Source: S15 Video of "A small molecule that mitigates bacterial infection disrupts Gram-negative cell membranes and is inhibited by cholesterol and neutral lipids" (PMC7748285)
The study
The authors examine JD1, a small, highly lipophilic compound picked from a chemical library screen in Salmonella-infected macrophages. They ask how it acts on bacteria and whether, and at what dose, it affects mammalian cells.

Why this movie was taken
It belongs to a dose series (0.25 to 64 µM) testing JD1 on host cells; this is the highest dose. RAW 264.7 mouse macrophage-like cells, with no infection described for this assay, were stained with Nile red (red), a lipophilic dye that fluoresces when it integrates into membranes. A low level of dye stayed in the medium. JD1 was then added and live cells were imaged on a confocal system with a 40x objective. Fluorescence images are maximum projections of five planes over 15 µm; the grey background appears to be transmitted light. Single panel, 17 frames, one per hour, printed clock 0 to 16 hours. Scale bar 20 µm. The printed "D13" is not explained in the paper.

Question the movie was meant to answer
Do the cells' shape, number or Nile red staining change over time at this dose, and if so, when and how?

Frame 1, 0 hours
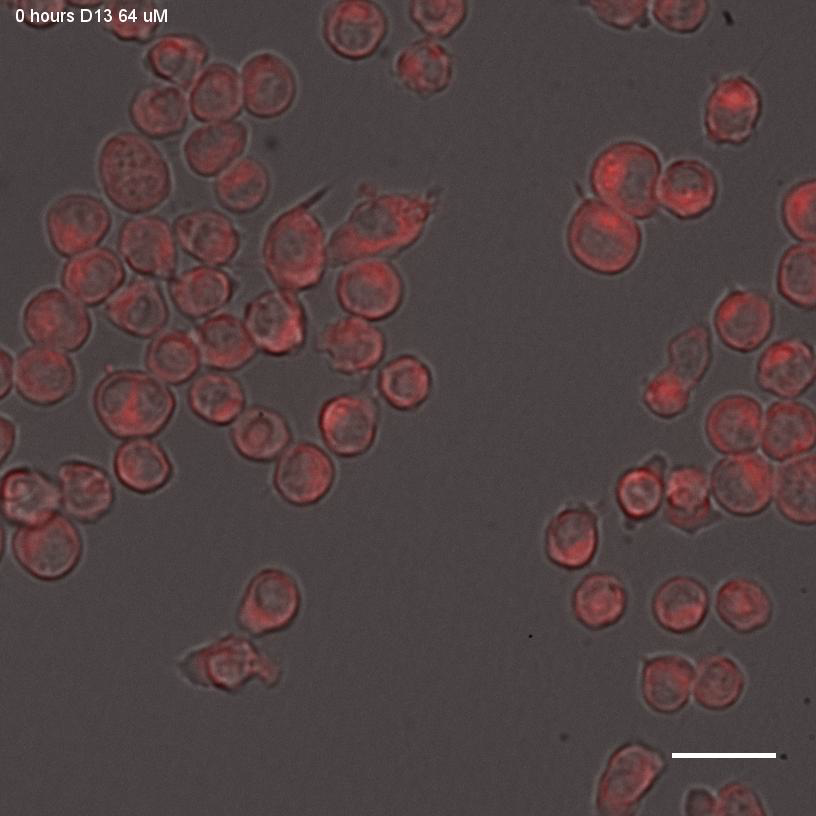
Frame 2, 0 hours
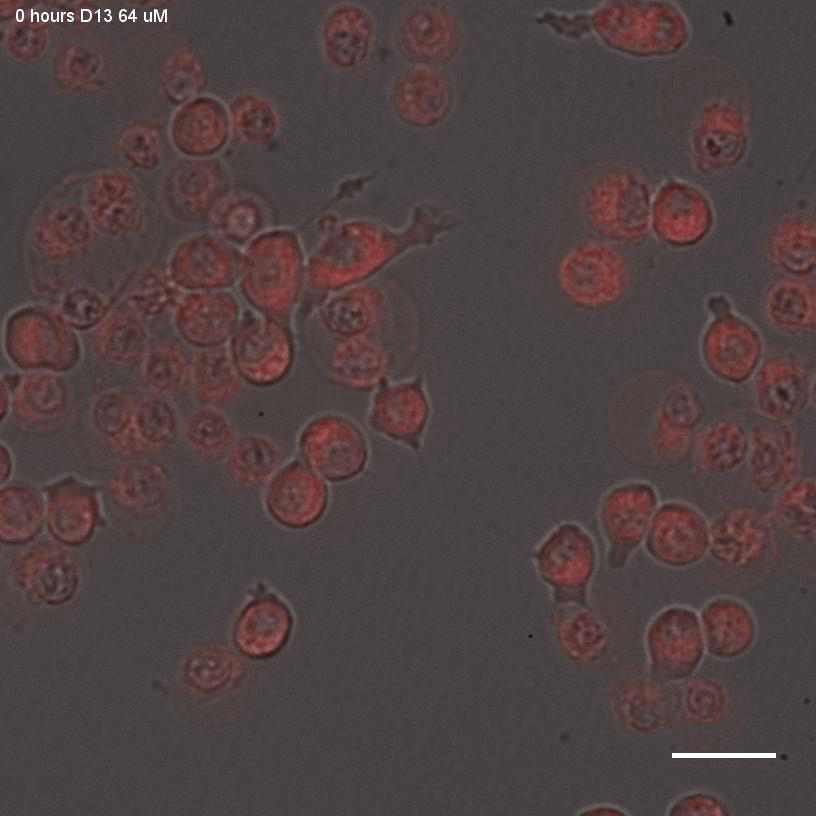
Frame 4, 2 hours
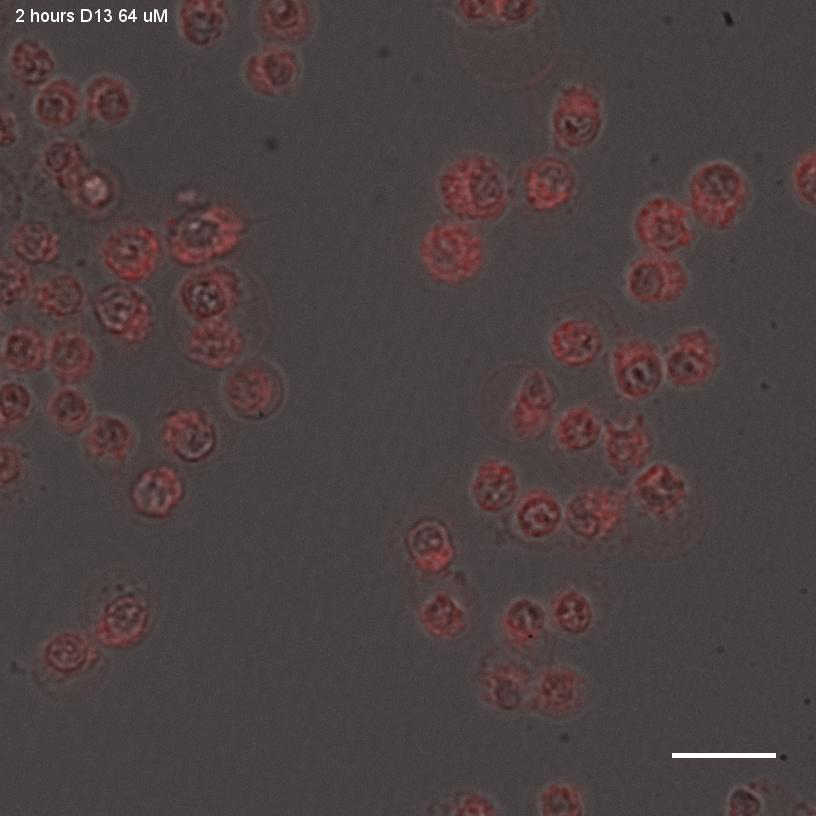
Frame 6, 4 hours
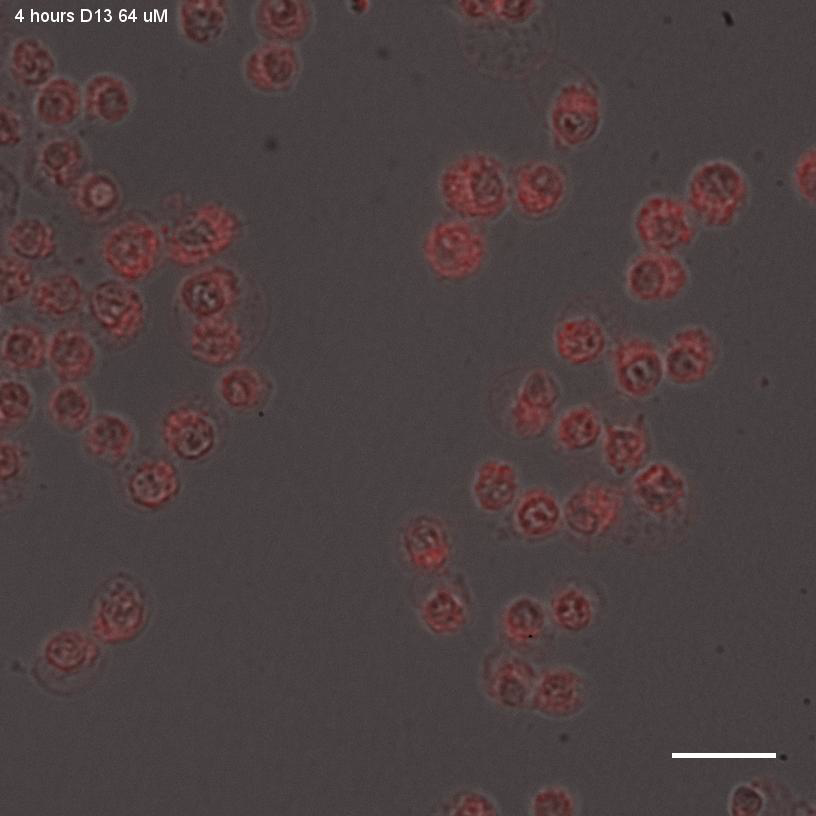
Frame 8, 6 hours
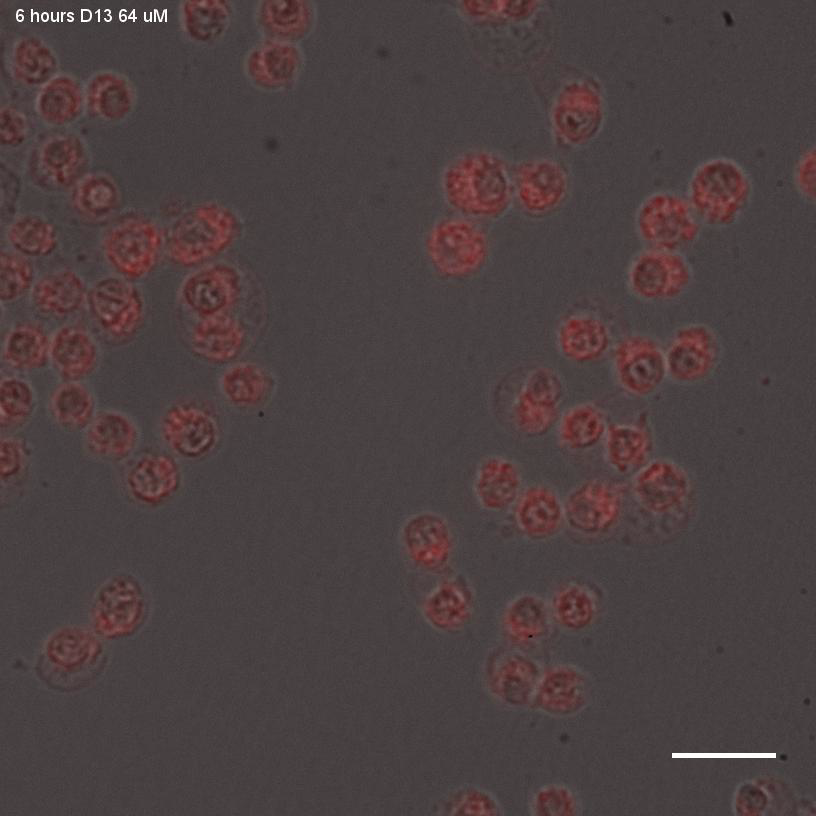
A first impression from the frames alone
Cells that outlast the first collapse put out new protrusions, then retract them before failing. The frames show that these are not all old processes. The small cell by the stacked pair is smooth in frame 1 and spiky in frame 2. The cell above the two-lobed body is round in frame 1 and has a blunt, dark-tipped knob in frame 2. By frame 3 both are smooth again, and by frame 4 they have failed. Protrusion needs organised cytoskeleton, so these cells probably passed through an active response before losing integrity. Inference: sublethal calcium entry, stress-driven contraction, membrane addition during repair, or a macrophage response to neighbours' spilled contents. The knob could instead be a bleb, and ordinary ruffling could add spikes by chance.

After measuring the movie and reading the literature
Brief protrusions before death are not clearly special
A few macrophages that survive the first hour of a lethal drug dose put out spikes or knobs that are gone an hour later, but cells at a quarter of that dose did the same and stayed intact, so nothing here shows that the protrusions are a step towards death.

What cannot be tested comes first. No vehicle movie exists for this assay, frames are an hour apart, and nothing reports actin, calcium or membrane leakage. Cause and mechanism are therefore untested.

What is seen: about 22 cells in the 64 µM well are intact in frame 2. By eye, about 10 carry a clear process, and about 4 of the 21 visible an hour earlier look new. One cell is round, then spiky, then round, then ringed by a swelling. Another grows a blunt dark knob, rounds and collapses, though a small nub was there at the start. The reader's third example already had its tail. Drift correction supports the identity of the first two. So the observation holds for a few cells.

Is this a response on the way to death? At 16 µM about 5 of 19 cells gain a long process or knob over the same hour, lose it within two hours, and all 5 are intact at the last frame compared. One of these was added because I had already noticed it; without it the count is 4 of 18. Protrusion and loss can therefore happen without collapse in that period. At 32 µM, a lethal dose, only 1-2 of 18 gain a process, while most lose edge spikes. There is no simple dose order.

Against my reading: only 1-3 of 20 cells at 0.25 µM gain a process, and those are small. The difference from 64 µM is not significant (p=0.34-1.00), and from 16 µM it is p=0.09-0.45, but such small counts cannot show that the rates are equal. A drug effect remains possible. So does a focus effect: the spiky frame also looks optically different, and my attempt to measure focus failed.

The rounding half resembles published work. Macrophages dying by pyroptosis become smooth and round before losing integrity. Transient ruffles and filopodia are described on this cell line, and lamellipodia that appear and retract are described in motile cells. Fig 7A shows spiky or elongated cells before treatment and in DMSO, but no 64 µM panel and nothing between 10 minutes and 8 hours. The paper's passages on this assay do not mention the sequence.

I put ordinary turnover, perhaps with settling after handling, at about 50%, focus at 20%, and a drug-induced active response at 18%. The finding is weak and probably ordinary. A vehicle well imaged every half minute, with an actin reporter and a leakage dye, would decide.

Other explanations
1. Drug-induced active protrusion (calcium entry, contraction, membrane repair), about 18%. For: the highest fractions are at 16 and 64 µM (26% and 19%, against 5-15% at 0.25 µM). Against: none of these differences is significant, and 32 µM goes the other way. Mechanism untested. 
2. Focus or optical change between frames, about 20%. For: cell A is dark-rimmed in frames 1 and 3 and bright-haloed in the spiky frame 2; first frames of the 16 and 32 µM wells look ruffled and the next ones smooth. Against: other processes are visible in 64 µM frame 1, and 16 µM cells change body shape too. My focus measurement failed, so this is unresolved. 
3. Blebs or retraction remnants, about 8%. For: knobs are blunt, nearly free of Nile red, and cell B had a nub there before. Against: cell A's sharp corners look like attachment points. No actin signal. 
4. Response to neighbours' spilled contents, about 4%. Against: 16 µM cells do the same with almost no lysis nearby. Conditioned medium was not tested.

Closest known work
PMC6294780 (opened), nearest for the second half: macrophages dying by pyroptosis round up with a smooth membrane before losing integrity, with balloon-like protrusions at rupture. Same: smoothing and rounding precede failure. Differs: inflammasome trigger, primary cells, no early spike phase in the passages read. 
PMC8375126 (opened), nearest for the first half: live imaging of filopodia and constantly moving ruffles on RAW 264.7 cells; LPS and CSF-1 raise ruffling. Same: cell line and transient projections. Differs: activated cells, much faster imaging, no toxic compound. 
PMC3914813 (opened): model of lamellipodia that repeatedly appear and retract. Same: transient protrusion without a special stimulus. Differs: model, not macrophages. 
PMC3210454 (opened): sublytic pneumolysin makes non-permeabilised astrocytes retract. Same: survivors of membrane attack change shape. Differs: toxin, cell type, retraction rather than protrusion. 
PMC8510524 (opened): later JD1 paper; its membranous protrusions are on bacteria. 
Left as new: only the unproved suggestion that JD1 itself raises protrusion before rounding.

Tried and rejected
Whole-frame phase correlation locked onto static pattern; replaced. The automatic outline-residue count missed cell B's knob and counted debris and halos, so none of its values now carries the argument; taken at face value it rose in frames 1-2 at 2 µM (0.37 to 0.89 per body) and 0.25 µM (0.14 to 0.23), and fell at 32 µM (0.35 to 0.11) and slightly at 8 µM (0.49 to 0.43). Radial edge profiles for focus were too sensitive to centring. The radial extent measure was swamped by neighbours, giving similar values in smooth and spiky frames; only its patch intensities are used. In a check some cells appear twice; a check spaced them apart, and two remaining 16 µM pairs (4/5 and 17/20, two ends of one cell) were merged by eye. The 16 µM count of 19 is 18 distinct cells from a check plus the knob cell from checks, added because it was already noticed, which favours my reading; without it the count is 4 of 18. Some 0.25 µM cells may be mismatched because drift was large. Two already dead 32 µM bodies were excluded.

